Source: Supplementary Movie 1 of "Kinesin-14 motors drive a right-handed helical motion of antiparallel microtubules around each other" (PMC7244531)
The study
The authors use purified proteins, not cells, to study in three dimensions how Drosophila kinesin-14 (full-length GFP-Ncd, a minus-end-directed motor that cross-links microtubules) moves one microtubule along another.

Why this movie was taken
It is an example event from the assay with suspended microtubules. A long rhodamine-labelled template microtubule (white) is fixed by antibodies on polymer ridges 370 nm high. Here it spans two 10 µm wide valleys, where it hangs free, with a 2 µm wide ridge between them, where it is held to the surface. A short Atto647n-labelled transport microtubule (cyan) is cross-linked to it by 4 nM Ncd, with ATP present. The motors are not shown. The red line is the averaged tracked position of the template; the blue line is the tracked trajectory of the transport microtubule, drawn in full from the first frame. The blue dots are not explained. Single panel, two-dimensional epifluorescence view; printed clock 0 to 369 s; scale bar 5 µm.

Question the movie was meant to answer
How does the transport microtubule move relative to the template, and does this depend on whether the template is suspended or surface-held?

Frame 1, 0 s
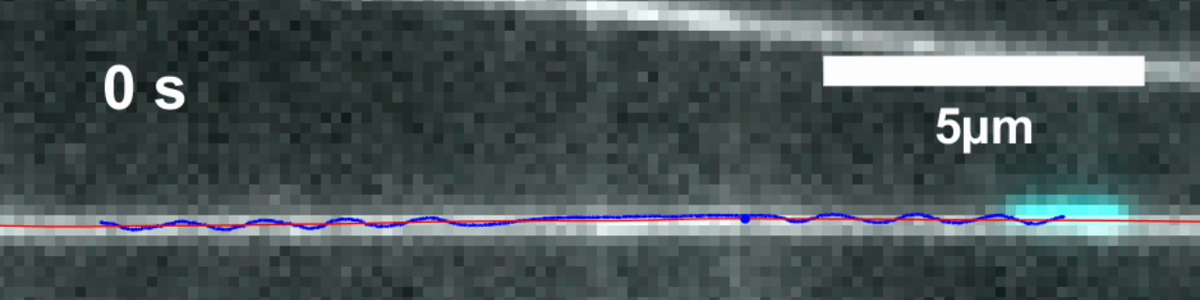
This is a minimal sliding machine: two microtubules bridged by Ncd, a homodimer known from other work to bind one microtubule through its ATP-driven, minus-end-directed motor domains and the other through its diffusible tails. In antiparallel pairs such motors slide the filaments apart, while parallel pairs stay statically cross-linked in surface assays [PMC5992172]; polarity is not marked here, but sustained transport would suggest an antiparallel pair. The experiment asks whether Ncd also pushes sideways. If it does, the transport microtubule should wind around the template where the template hangs free and its whole circumference is accessible, but not where the ridge blocks its underside.

At 0 s the transport microtubule, about 2 µm long, lies lengthwise along the template at one end of the pre-drawn trajectory, its signal slightly to one side of the template axis, as expected for a cross-linked pair. No movement has been seen yet, but the track records a path of about 15 µm, averaging roughly 40 nm/s if it spans the full clock. The path swings regularly across the axis every 1.3 µm or so in both outer stretches and is nearly straight between them, presumably around the ridge. That pattern suggests helical motion, although the swings alone, seen in projection, do not give its handedness.

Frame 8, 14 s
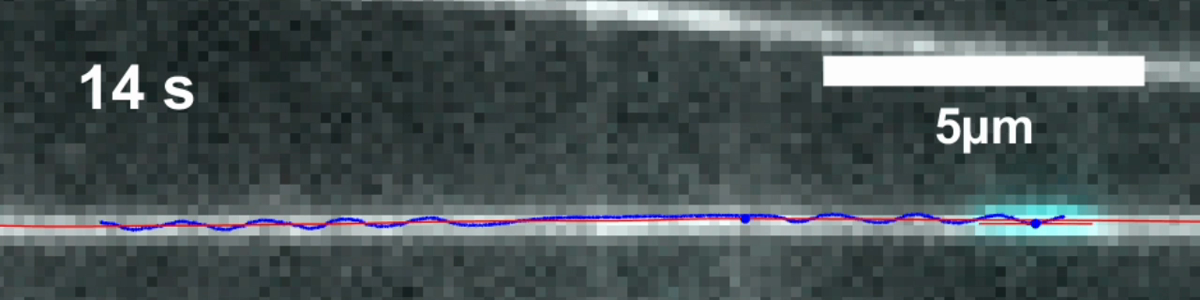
Ncd is now sliding the transport microtubule along the free-hanging template and carrying it sideways at the same time. The short microtubule advances about 0.45 µm toward the ridge at a steady 30-40 nm/s, matching the average inferred from the track. Meanwhile its tracked centre, marked by the moving dot, shifts from one side of the template axis to the other, crossing at around 8 s.

That sideways shift is roughly 0.1 µm, about what two cross-linked microtubules would give if one passed around the other, with some 40 nm between their axes. The transport microtubule stays parallel to the template, which fits several Ncd bridges along the overlap rather than a single pivot. Probably each motor's stepping has a small sideways bias, which the bridges add up into a torque.

One crossing could still be chance drift, and this view cannot show whether the microtubule passed over or under. Regular repeats would favour helical motion.

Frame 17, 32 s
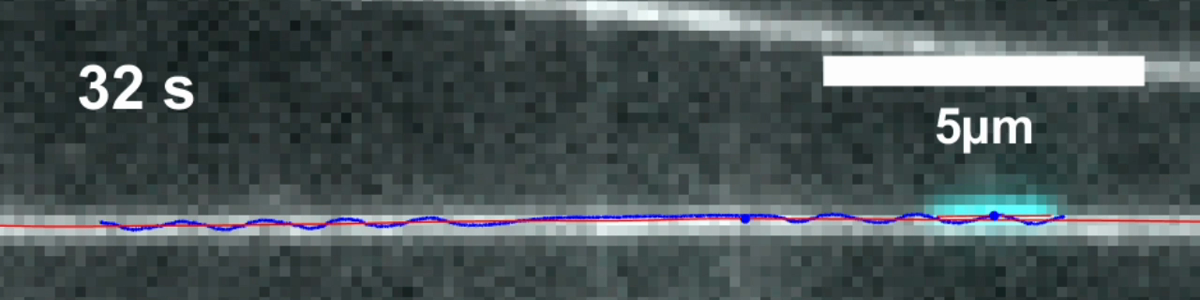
Ncd has now carried the transport microtubule back across the template axis, returning it to the side where it started. It dwells at its sideways extreme until about 16 s, crosses at around 22 s and reaches the opposite extreme by about 28 s, again shifting roughly 0.1 µm. Forward sliding toward the ridge stays at about 36 nm/s throughout, so the sideways motion does not appear to stall the motors.

This second, opposite crossing weakens the chance-drift explanation. Slow turning points with faster crossings are what circular motion looks like from above, and the cycle so far, about 30 s and just over 1 µm, fits the track's spacing. Rocking between two sides would still look similar.

The earlier "parallel" needs a small correction: the fitted axis tilts slightly during the crossing, leading end first, then realigns. This probably reflects a stiff rod, held by several bridges, being steered obliquely around the freely accessible template.

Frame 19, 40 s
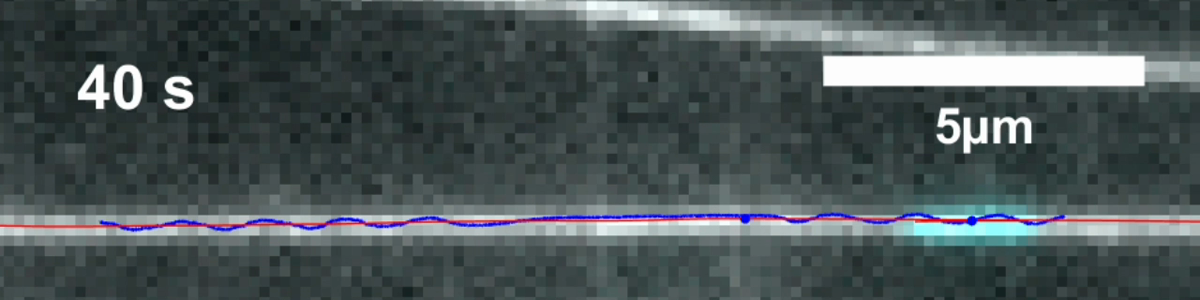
Ncd has carried the transport microtubule across the template axis again, in the same direction as the first crossing at about 8 s. The tracked centre starts this interval at its sideways extreme, about 65 nm off the axis, and crosses near 39 s. By 40 s it lies only just past the axis, so this swing is not finished.

Like crossings about 31 s and 1.2 µm apart complete one cycle, close to the track's spacing. That regularity favours a steady sideways bias in Ncd stepping over random drift. If this is true circling at the 50-70 nm reached in projection, the sideways path is only about 0.3-0.4 µm per turn, so forward stepping dominates. Sliding indeed continues at about 40 nm/s through the crossing.

The leading end again appears to cross slightly first, supporting oblique steering. A rocking motion is still not excluded, since height is not visible here. The ridge, where the underside is blocked, remains the key test.

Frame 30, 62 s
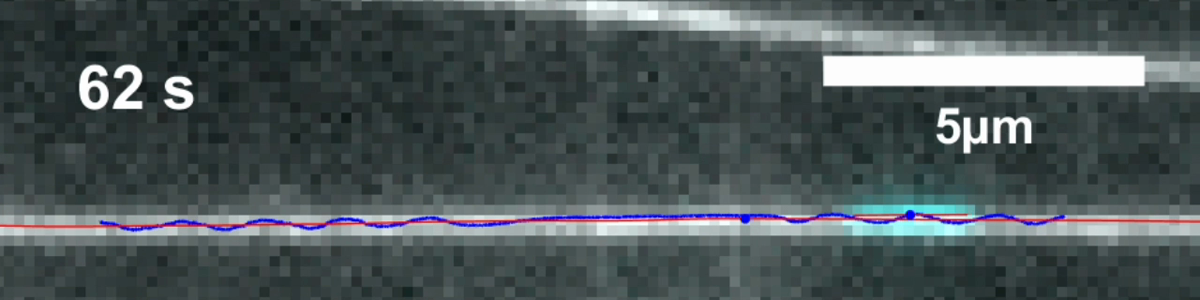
Ncd has completed the swing begun at 39 s and carried the transport microtubule back across the template, so two full sideways cycles are now on record. The microtubule turns at about 44-46 s, recrosses near 52 s lying almost parallel to the template, and reaches the opposite extreme by about 60 s. The leading end does not clearly cross first this time, so the oblique tilt seen in the two previous crossings is not constant. The microtubule last crossed in this direction at 22 s, giving a repeat of about 31 s and 1.2 µm that matches the other crossings. Sliding averages about 43 nm/s, with no clear slowing in either crossing.

So regular a repeat makes a persistent torque from sideways-biased stepping more likely. Motors simply following a twisted protofilament lattice could also wind, but in 14-protofilament microtubules that twist takes roughly 6-9 µm per turn [PMC4569553], so it probably cannot explain this short repeat. Without height information, circling remains an inference, and the transport microtubule has yet to reach the straight part of its track.

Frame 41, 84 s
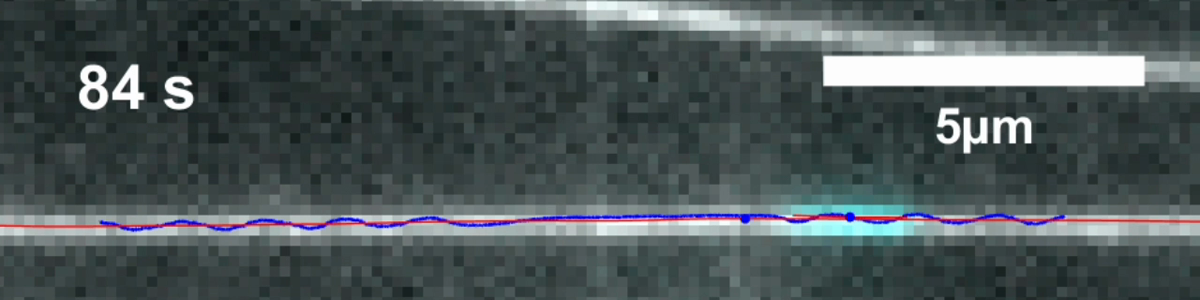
Ncd has driven the transport microtubule through a third sideways cycle, moving it across the template at about 67 s and back at about 81 s, with a slower turn at 72-76 s. The like crossings now fall near 8, 39 and 67 s and near 22, 52 and 81 s. A rhythm of about 30 s that keeps its timing over three cycles is hard to get from diffusing cross-linkers and points to a consistent sideways component in motor stepping.

The swing is still about 0.1 µm, so the bridges hold the pair at a roughly constant separation. Forward sliding stays near 42 nm/s. The leading end tilts ahead clearly at 67 s and, less clearly, just after 81 s, as if motors at the front sometimes steer the rod before the rest follow.

The leading end is now less than a micrometre from where the track flattens, probably near the ridge edge. Because it leads the centre by almost 1 µm, a blocked underside should stop circling before the centre arrives. That test has not yet happened.

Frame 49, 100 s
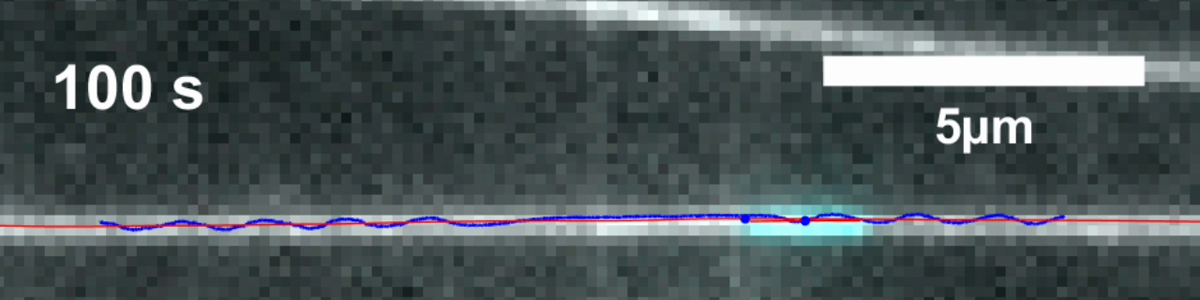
Ncd has begun a fourth sideways cycle just as the transport microtubule reaches the ridge. The tracked centre stays on one side of the template until about 96 s, crosses at roughly 98 s and lies about 25 nm past the axis by 100 s. Similar crossings came near 8, 39 and 67 s, so the rhythm of about 30 s still holds. Forward sliding covers about 0.7 µm, still near 43 nm/s.

The leading end now lies at the edge of a brighter template stretch about 2 µm long, bounded by faint bands. This is probably the ridge, so the track seems to flatten where the support begins.

The last crossing occurred while most or all of the overlap was still suspended, so it does not yet test blocking. If the ridge bars the underside, the leading end should be confined first, and the bridges along this stiff rod should then hold back the trailing part. Unbroken forward sliding with sideways motion stopped would indicate that stepping persists while the torque is resisted.

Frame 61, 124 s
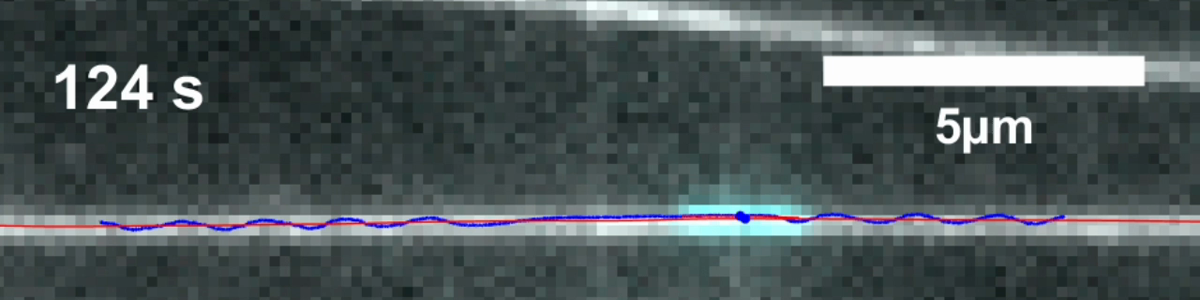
Ncd keeps sliding the transport microtubule forward as it moves onto the ridge, while its sideways motion now seems to stop. The tracked centre reaches one sideways extreme near 104 s and crosses the template at about 108 s, on schedule after 22, 52 and 80 s, with only the leading tip on the support. It then stays on that side through 124 s, about when the rhythm predicted a return crossing. By then roughly half the overlap lies on the ridge. Forward sliding averages about 42 nm/s, as before.

This is the pattern expected if motors keep stepping while the surface under the template resists their torque: probably the crossing at 108 s went over the top and the next would have to pass underneath. Pure rocking across the top does not readily explain a hold on one side. The missed crossing is barely due, however, so the flat track ahead is the stronger test.

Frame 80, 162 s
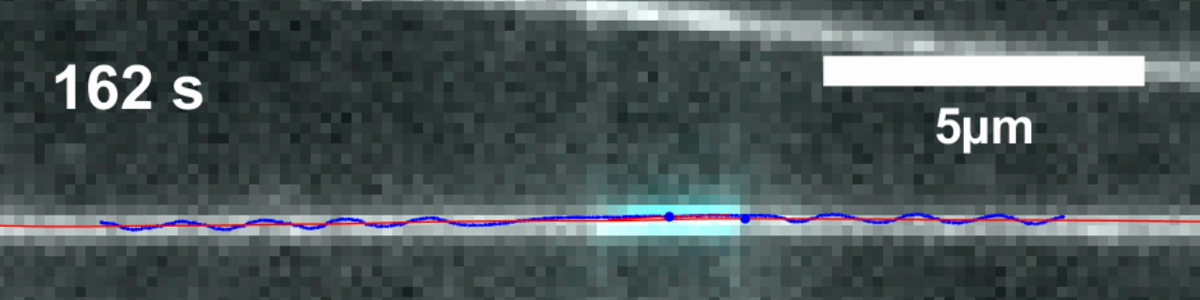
Ncd has now carried the transport microtubule fully onto the supported stretch, and sideways crossing has stopped while forward sliding continues. The tracked centre stays on the same side of the template, about 50-60 nm off its axis, from 124 to 162 s. At the earlier rhythm it should have crossed roughly three times, near 125, 137 and 153 s. The 1.1 µm it advances would have given almost a full turn on the free template.

This strengthens the blocking explanation: the bridges probably keep stepping and exerting torque, while the surface prevents the microtubule from passing underneath. A loss of torque in this stretch would look the same.

Sliding slows from about 42 to about 26 nm/s between 124 and 142 s, then picks up to about 31 nm/s by 162 s although more of the overlap is by then supported. Contact friction or blocked torque should instead slow it most when the whole overlap lies on the ridge, so a temporary change in the number or state of the bridges, which are not shown, is at least as likely. By 162 s the overlap fills the ridge, its leading tip near the far edge, so renewed crossing beyond it would show that the motors kept their sideways bias.

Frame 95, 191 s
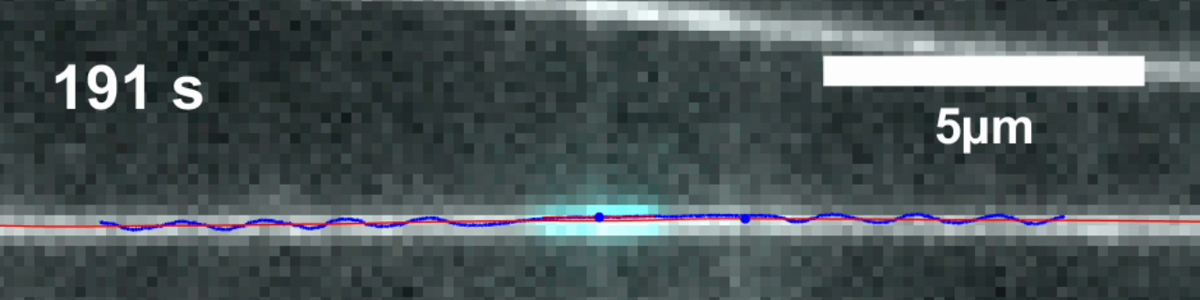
Ncd is pushing the leading half of the transport microtubule off the ridge into the second suspended stretch, but sideways crossing has not resumed. The tracked centre advances about 1.1 µm to the far edge of the ridge, staying roughly 50 nm off the axis on the same side. Crossings expected near 167 and 182 s at the earlier rhythm are missing.

This fits a stiff rod constrained by its trailing half: motors over the valley may again be free to turn it, but bridges along the supported half probably hold it at the side. The mirror case occurred on entry, when crossing stopped with about half the overlap on the ridge.

Sliding rises further to about 38 nm/s, a value already reached by 168-172 s with most of the overlap still supported. Recovery while the underside is still blocked again argues against contact or blocked torque as the sole cause of the slowdown; fluctuating bridge number remains possible. The blocking model predicts renewed crossing once the trailing end leaves the ridge.

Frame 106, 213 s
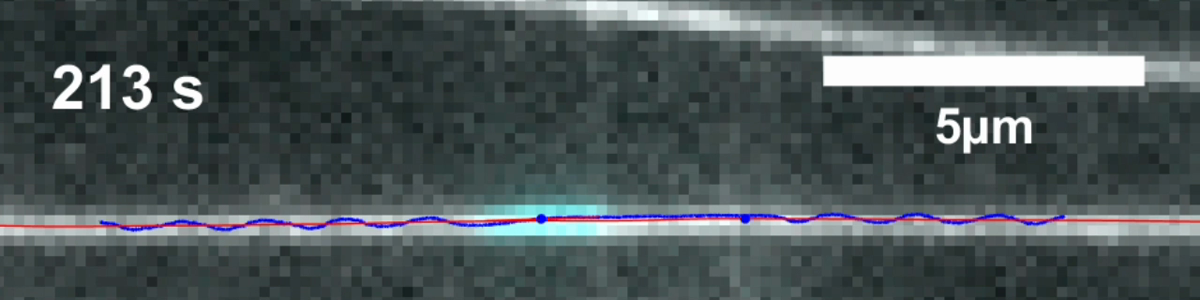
Ncd has pushed almost the whole transport microtubule back over a valley, and sideways motion is just beginning to return. The tracked centre stays about 45-50 nm off the template axis until roughly 209 s, then drifts in to about 30 nm by 213 s. By then the trailing end has only just reached the far edge of the ridge. Before that, the fitted axis already slants, with the leading end nearer the template axis while the trailing part stays to the side, as if a stiff rod were being steered at its free front and held at its rear.

This is when the blocking model predicts release, and it weakens a lasting loss of torque, but the drift is small and no crossing has occurred yet. Even a crossing would not show whether the microtubule passes underneath or back over the top, since both look alike from above. Sliding averages about 41 nm/s, back to the pre-ridge rate, with no burst as the constraint ends.

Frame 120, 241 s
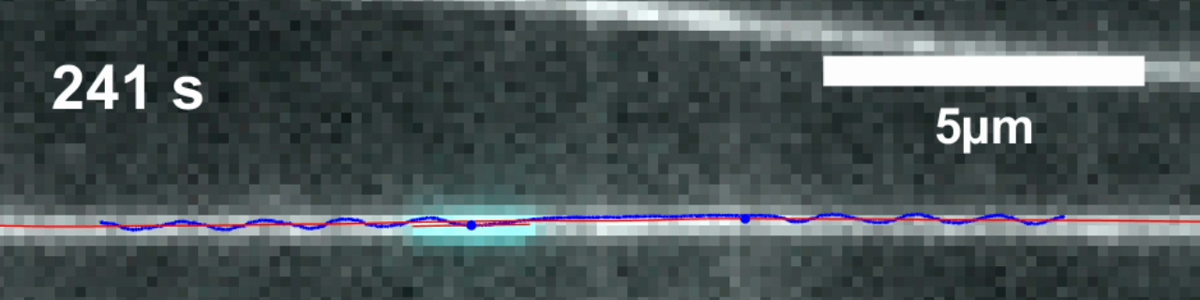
Ncd has now carried the transport microtubule across the template for the first time since 108 s, and this happened only once the whole overlap hung free. The tracked centre reaches the template axis near 223 s, with the trailing end a few hundred nanometres beyond the ridge, and settles about 60 nm off the opposite side by 237-241 s. This is the crossing direction that was missing on the ridge, so the result fits surface blocking and argues against a lasting loss of torque. If the crossing at 108 s went over the top, this one probably passed underneath, though height is still not visible.

The swing takes about 30 s from side to side, roughly twice as long as before the ridge, while sliding stays near 39 nm/s. Lingering contact of the trailing end could slow its start but not easily its later part, so a changed set of bridges is also possible. Several regular crossings would show whether the original rhythm returns.

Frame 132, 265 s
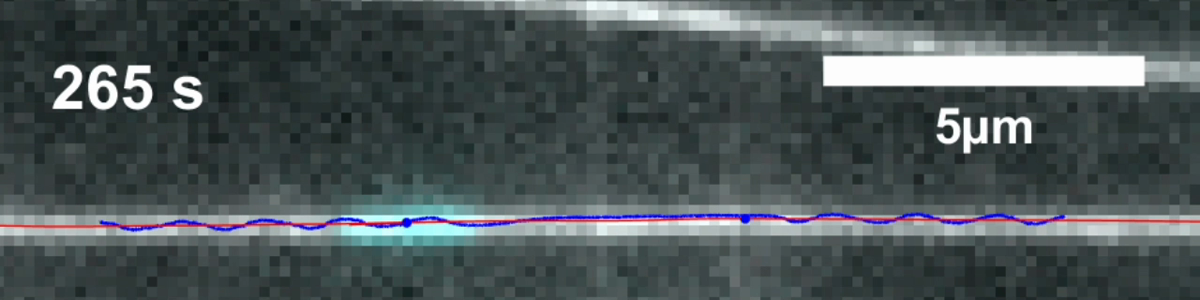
Ncd is again swinging the transport microtubule across the freely suspended template at about its original pace. The tracked centre leaves its sideways extreme after about 245 s, crosses the axis near 249 s, turns on the other side around 257 s, and is back at the axis by 265 s. These two opposite crossings are about 16 s and 0.65 µm apart, close to the half-cycle before the ridge. The leading end lies slightly nearer the template axis as the microtubule starts back, fitting the earlier oblique steering.

The slow swing after the ridge therefore looks transient, which weakens a lasting change in the bridges as its cause. Sliding stays near 42 nm/s, so the motors' sideways bias probably persisted while the surface resisted it. If the crossing at 223 s passed underneath, those at 249 and 265 s probably went over and under in turn, but height remains unseen, and one half-cycle cannot yet establish the full rhythm.

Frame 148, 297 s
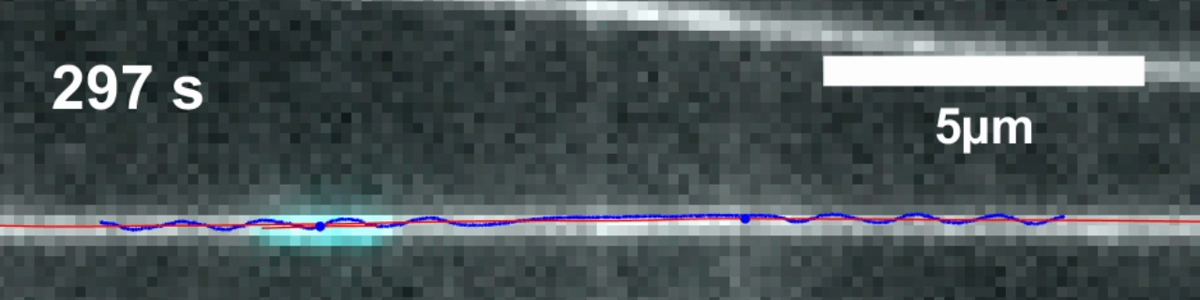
Ncd has restored regular sideways motion in the second suspended stretch, carrying the transport microtubule through another full cycle. From the axis at 265 s, the tracked centre turns about 50 nm to one side near 275 s, recrosses near 281 s, turns on the other side around 287 s and crosses again near 295 s. Like crossings are again 30-32 s and about 1.3 µm apart, and sliding averages 42 nm/s, so the ridge left neither rhythm nor speed lastingly changed. This argues that the sideways bias belongs to the motor-microtubule system and that the surface only resisted it.

The leading end runs slightly ahead near 265 and 295 s but not at 281 s, so front-first steering accompanies some crossings only.

The ridge also offers a clue to handedness. If the crossing barred there is the underneath one, and the image is an unmirrored view from above, the microtubule circles clockwise seen from behind, a right-handed helix. That sense would agree with gliding assays, in which Ncd turns microtubules clockwise as seen from their minus, trailing end [PMC9235856]. It remains an inference, since height is not measured.

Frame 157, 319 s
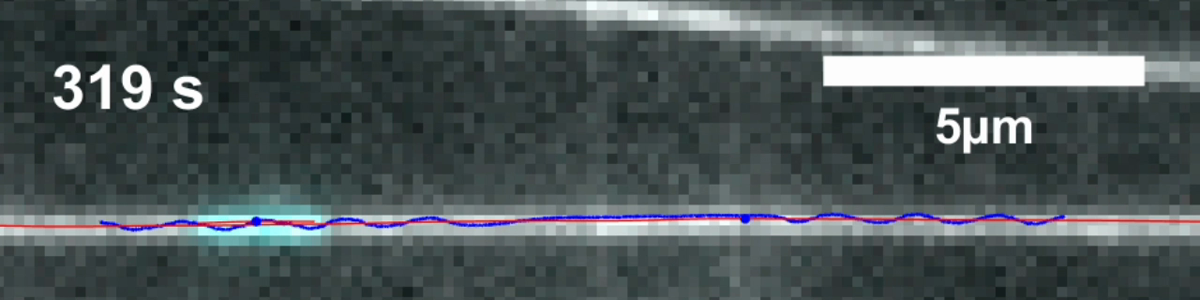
Ncd carries the transport microtubule through another half-turn in the second suspended stretch, at an unchanged pace. The tracked centre turns about 65 nm to one side of the template near 299-303 s, crosses the axis at about 308 s and is on the other side by 311 s. It turns again between 313 and 319 s, and by 319 s it has not yet recrossed. The 308 s crossing follows the like one at 281 s by 27 s, within the spread of earlier cycles. Sliding covers about 1 µm at 43-45 nm/s, with no pause at the crossing.

This crossing has the same direction as the one at 108 s, so under the blocking model it goes over the top. Forward speed similar to that in the opposite crossings suggests the motors stay cross-linked and stepping all the way around.

Here the microtubule stays almost parallel to the template and its leading end does not clearly cross first, as at 52 and 281 s, so oblique steering is not a regular part of each crossing.

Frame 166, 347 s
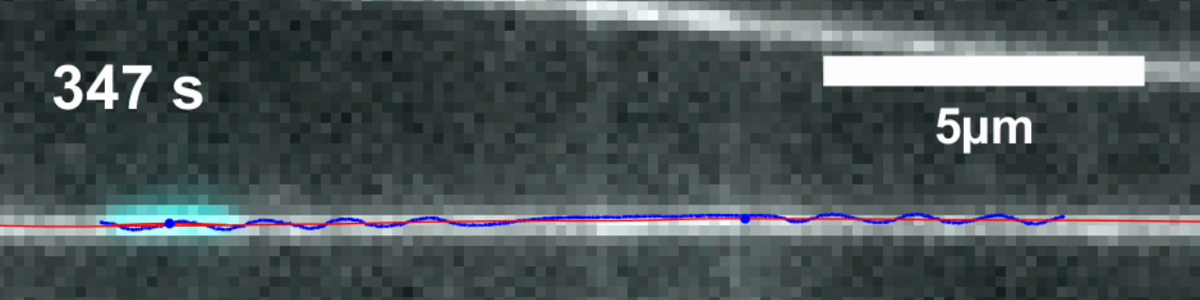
Ncd carries the transport microtubule through most of another sideways cycle, now slightly faster. The tracked centre crosses the template axis at about 322 s, stays near the opposite extreme at 327-331 s and, by its track, recrosses around 336 s. It is near the other extreme at 341 s. By 347 s it has started back but still lies about 30 nm short of the axis, so the next crossing has not yet happened.

Sliding rises to about 48 nm/s. The crossing near 336 s follows the like one at 308 s by about 27 s and 1.3 µm, against 31-32 s and about the same distance when sliding was near 41 nm/s. A few cycles are weak evidence, but forward and sideways motion speeding up together suggests that both come from the same motor steps. The repeat would then be set by distance travelled, whereas a swing independent of stepping should keep its timing. The microtubule stays nearly parallel at both extremes, as expected for a pair held by several bridges. Height is still unseen.

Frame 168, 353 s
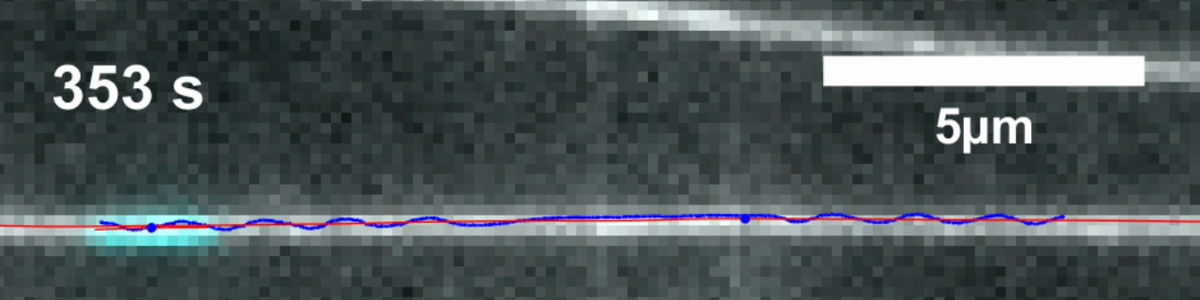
Ncd completes the crossing that was approaching at 347 s, carrying the transport microtubule to the other side of the freely hanging template. The tracked centre passes the axis at about 349-350 s, and by 353 s lies roughly 20 nm beyond it, short of the extreme. Sliding continues at about 46 nm/s, with no stall.

This crossing has the direction that was missing on the ridge and follows the like one near 322 s by about 28 s and 1.3-1.4 µm. The cycle is therefore shorter than the 31-32 s taken when sliding was slower, while the distance per turn is no smaller, which fits one motor step producing both forward and sideways movement, although the difference is small. Under the blocking model, this is a passage underneath, but its height is unseen.

By 353 s the fitted axis slants, with the leading end farther across than the centre. Oblique steering thus reappears here, after being unclear around 308 s.

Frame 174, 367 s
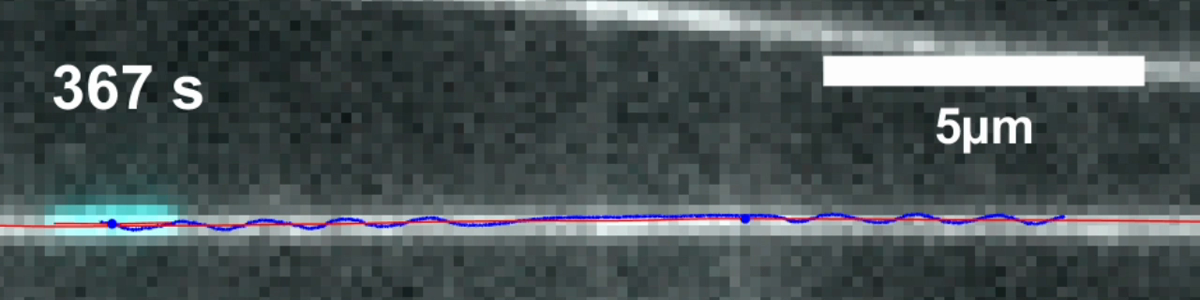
Ncd carries the transport microtubule through one more half-turn in the second suspended stretch. The tracked centre reaches its sideways extreme near 359 s, crosses the template axis at about 363-364 s and lies on the other side by 365-367 s. Its leading end starts back first, lying some 20-30 nm nearer the axis than the rest by 361 s, again fitting oblique steering.

The like crossing at 336 s came about 28 s and 1.3 µm earlier. Sliding has eased to about 44 nm/s and the repeat has barely changed, so this cycle neither strengthens nor weakens the idea that distance travelled sets each turn. Under the blocking model, this crossing goes over the top.

Near the end of the track, the answer is consistent: sideways cycling occurs in both valleys and is absent on the ridge, while forward sliding never stops. That supports helical motion driven by a sideways bias in Ncd, with the surface blocking passage underneath, although height, and therefore the right-handed sense, remains inferred.

